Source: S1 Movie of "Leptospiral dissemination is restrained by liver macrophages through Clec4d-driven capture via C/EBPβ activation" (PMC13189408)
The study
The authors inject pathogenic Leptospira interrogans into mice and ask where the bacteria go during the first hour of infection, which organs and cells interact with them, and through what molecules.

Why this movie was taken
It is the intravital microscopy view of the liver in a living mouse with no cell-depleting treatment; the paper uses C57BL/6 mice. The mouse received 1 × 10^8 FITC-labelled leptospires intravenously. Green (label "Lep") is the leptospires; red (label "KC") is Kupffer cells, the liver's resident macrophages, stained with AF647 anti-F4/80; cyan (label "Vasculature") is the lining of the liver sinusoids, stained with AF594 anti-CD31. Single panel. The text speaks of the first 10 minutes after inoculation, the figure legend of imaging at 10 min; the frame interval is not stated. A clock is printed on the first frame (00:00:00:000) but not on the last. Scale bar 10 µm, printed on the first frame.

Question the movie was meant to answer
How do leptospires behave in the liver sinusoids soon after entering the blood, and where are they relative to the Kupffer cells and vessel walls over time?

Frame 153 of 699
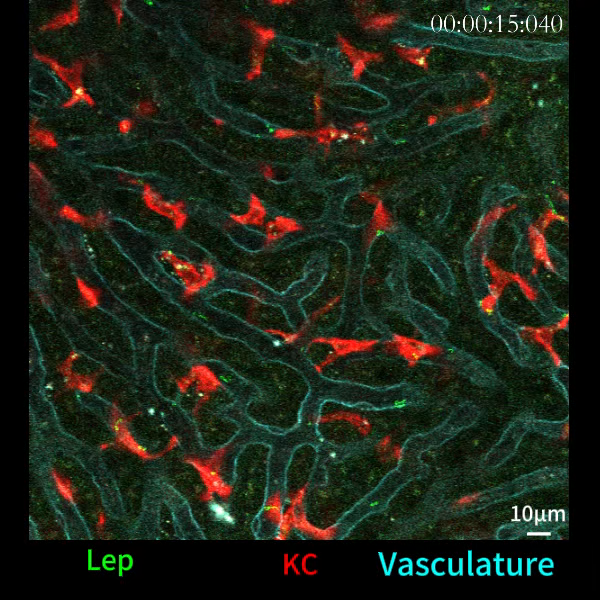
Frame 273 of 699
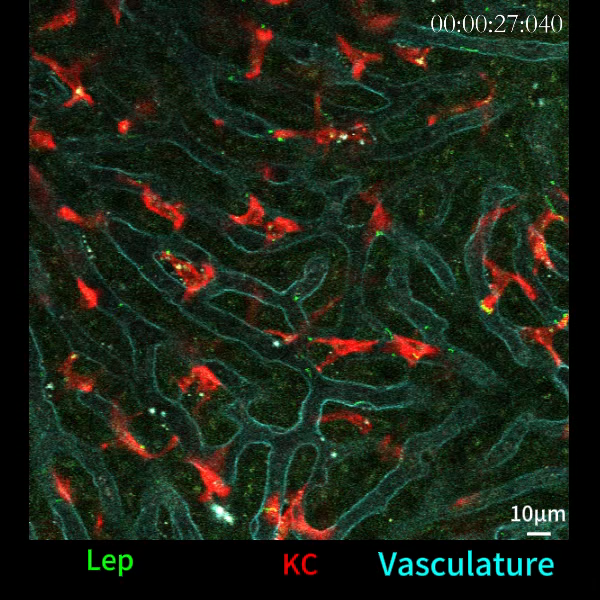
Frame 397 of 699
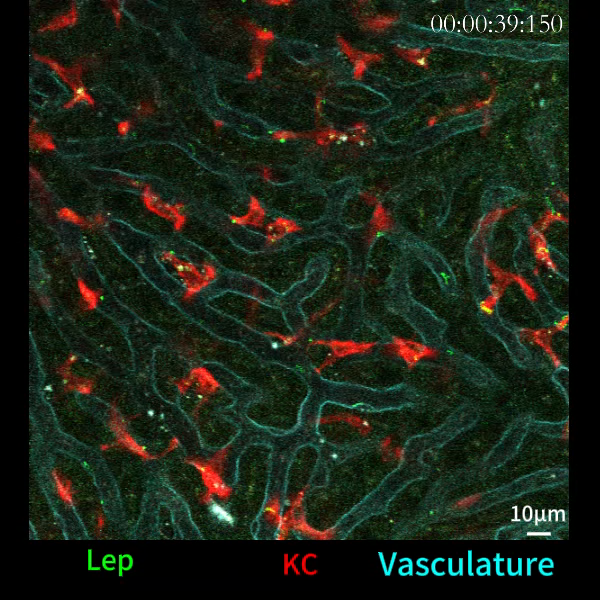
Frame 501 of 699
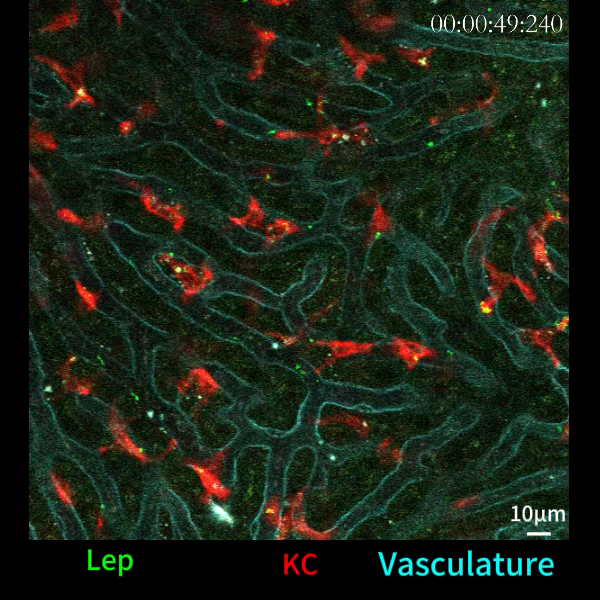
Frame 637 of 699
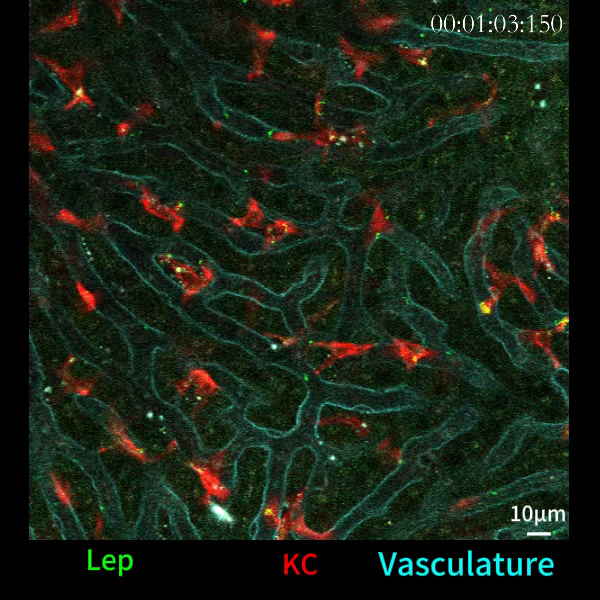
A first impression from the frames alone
Captured threads shorten and thicken into compact, sometimes loop-like bodies on the Kupffer cell. Seen: on the bottom cluster a thread-like signal at frames 140-280 becomes a compact, hooked or loop-like body by frames 539-699. The right-hand band also shortens and thickens. A streak on the arm base beside the crescent cell is elongated at frames 419-439 and rounder from about frame 459. Inference: the macrophage may be coiling or reeling in a long spirochaete within tens of seconds, an early step of uptake. Coiling phagocytosis has been described for other spirochaetes. The bacterium could also be tilting, balling up by itself, leaving focus or being replaced.

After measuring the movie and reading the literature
Some thread-like bacteria shorten on liver macrophages
In one movie of a living mouse liver, 4 of 9 extended Leptospira signals caught on resident macrophages became clearly shorter and more compact, and one of them was a thread whose free end moved towards the macrophage holding it; the second movie did not clearly repeat this.

The source paper treats capture of leptospires by Kupffer cells as a yes/no event. The first reader noticed that some captured threads become compact afterwards. That observation holds, but for a minority: of 13 signals on macrophages in S1, 9 were extended, and 4 of these shortened clearly. The decisive tests are missing: there is no z-stack, no actin or inside/outside label and no killed-bacteria control. The one repeat available, the untreated half of S2, came out against: 0 of 5 shortened clearly.

At the bottom macrophage a thread of about 5.6 µm, partly beyond the cell edge, shortens smoothly to about 3.5 µm and thickens until all its signal lies over the cell. Its fluorescence first dips by 28% and later exceeds the start, so tilt or added bacteria contribute. The right-hand band halves in length by frames 500-560 with similar total signal, then lengthens again as signal grows. The crescent-cell streak, offered only as possible, changes abruptly.

The most informative site was not in the first list. At the upper right a thread is held by a macrophage arm with its other end in the sinusoid. The free end moves from 8.8 to 6.9 µm from the anchor, mainly between frames 300 and 520, while the part on the cell folds into a hooked or ring-like body. Cell-side signal rises only late; over the whole movie both parts dim, more than a nearby static granule. A fourth signal compacts but loses a third of its brightness.

Drift is corrected, and 0 of 14 other stationary spots shorten by more than about 12%, so a global artefact is unlikely. What is seen is in-plane shortening. What is inferred, at about 50%, is that the macrophage gathers or folds the bacterium, partly by retracting its process. Tilt (20%), self-curling (15%) and replacement or addition (12%) remain. Coiling, internalisation and the rate in seconds are untested; the clock appears to follow playback and I found no frame interval.

The text passages and intravital figure panels examined do not report shape. Compaction of Borrelia in cultured human macrophages is known, leptospires are seen as round spots in macrophages after an hour, and macrophages bend long fibres. What is left as new is seeing the transition on Kupffer cells in a living mouse, in one movie: a new case of a known kind. Fast z-stacks with an inside/outside label and killed bacteria would decide it.

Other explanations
1. Tilt or movement out of the plane (about 20%). For: single plane, 30-38% loss at D, dip at A, early loss at T. Against: higher peak at A and B, stationary spots unchanged, T's tip travels in-plane.
2. The bacterium curls by its own motility while stuck (about 15%). For: (320,101) bends to a C; leptospires naturally form hooked and spiral ends (abstract). Against: the short state at A lasts hundreds of frames and T moves one way. Not tested with killed bacteria.
3. Replacement or addition of bacteria (about 12%). For: likely at the crescent-cell arm, late B and late A, where signal grows. Against: A and T change without a visible jump in the montages.
4. Drift, display or compression artefact (about 3%). Against: registration, stationary spots, saturated pixels at most 0.8% at B and near zero at A.

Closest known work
Nearest opened: PMC8301104, a review of Borrelia in human macrophages: coiling pseudopods wrap and pull the spirochete in, then it is compacted to a globular form in the phagosome. Same: a long spirochete becomes a compact body on or in a macrophage. Differs: cell culture, Borrelia, shown to be intracellular.
PMC9310662 (opened): L. interrogans as round spots in mouse peritoneal macrophages 1 h after infection, and spiral forms by electron microscopy. Same genus and compatible endpoint; no transition seen.
PMC12998087 (opened): alveolar macrophages bend long flexible nanowires into arcs and spirals during uptake. Same mechanical idea.
PMC5944952 (opened by keyword, no match; abstract): coiling uptake of Borrelia by neuroglia.
PMC11410268 (abstract only): engulfment of filamentous E. coli.
Left as new: seeing the shape transition of captured Leptospira on Kupffer cells in a live mouse; no such report found in my searches, which cover open-access titles and abstracts only.

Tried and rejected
Crescent-cell arm as a clean case: abrupt change between frames 421 and 451. Edge site (562,320): signal accumulates at the border. (380,232): two measurements disagree. Free-to-cell signal transfer at T as proof of reeling: holds only late, since cell-side signal falls over the whole movie. Macrophage area as proof of contraction: confounded by F4/80 dimming. Depleted half of S2 as negative control: too few objects and drift. Two dropouts in the T trace (frame 107 and about 650) are threshold failures at the dim mid-segment; the tip is visible in the kymograph.

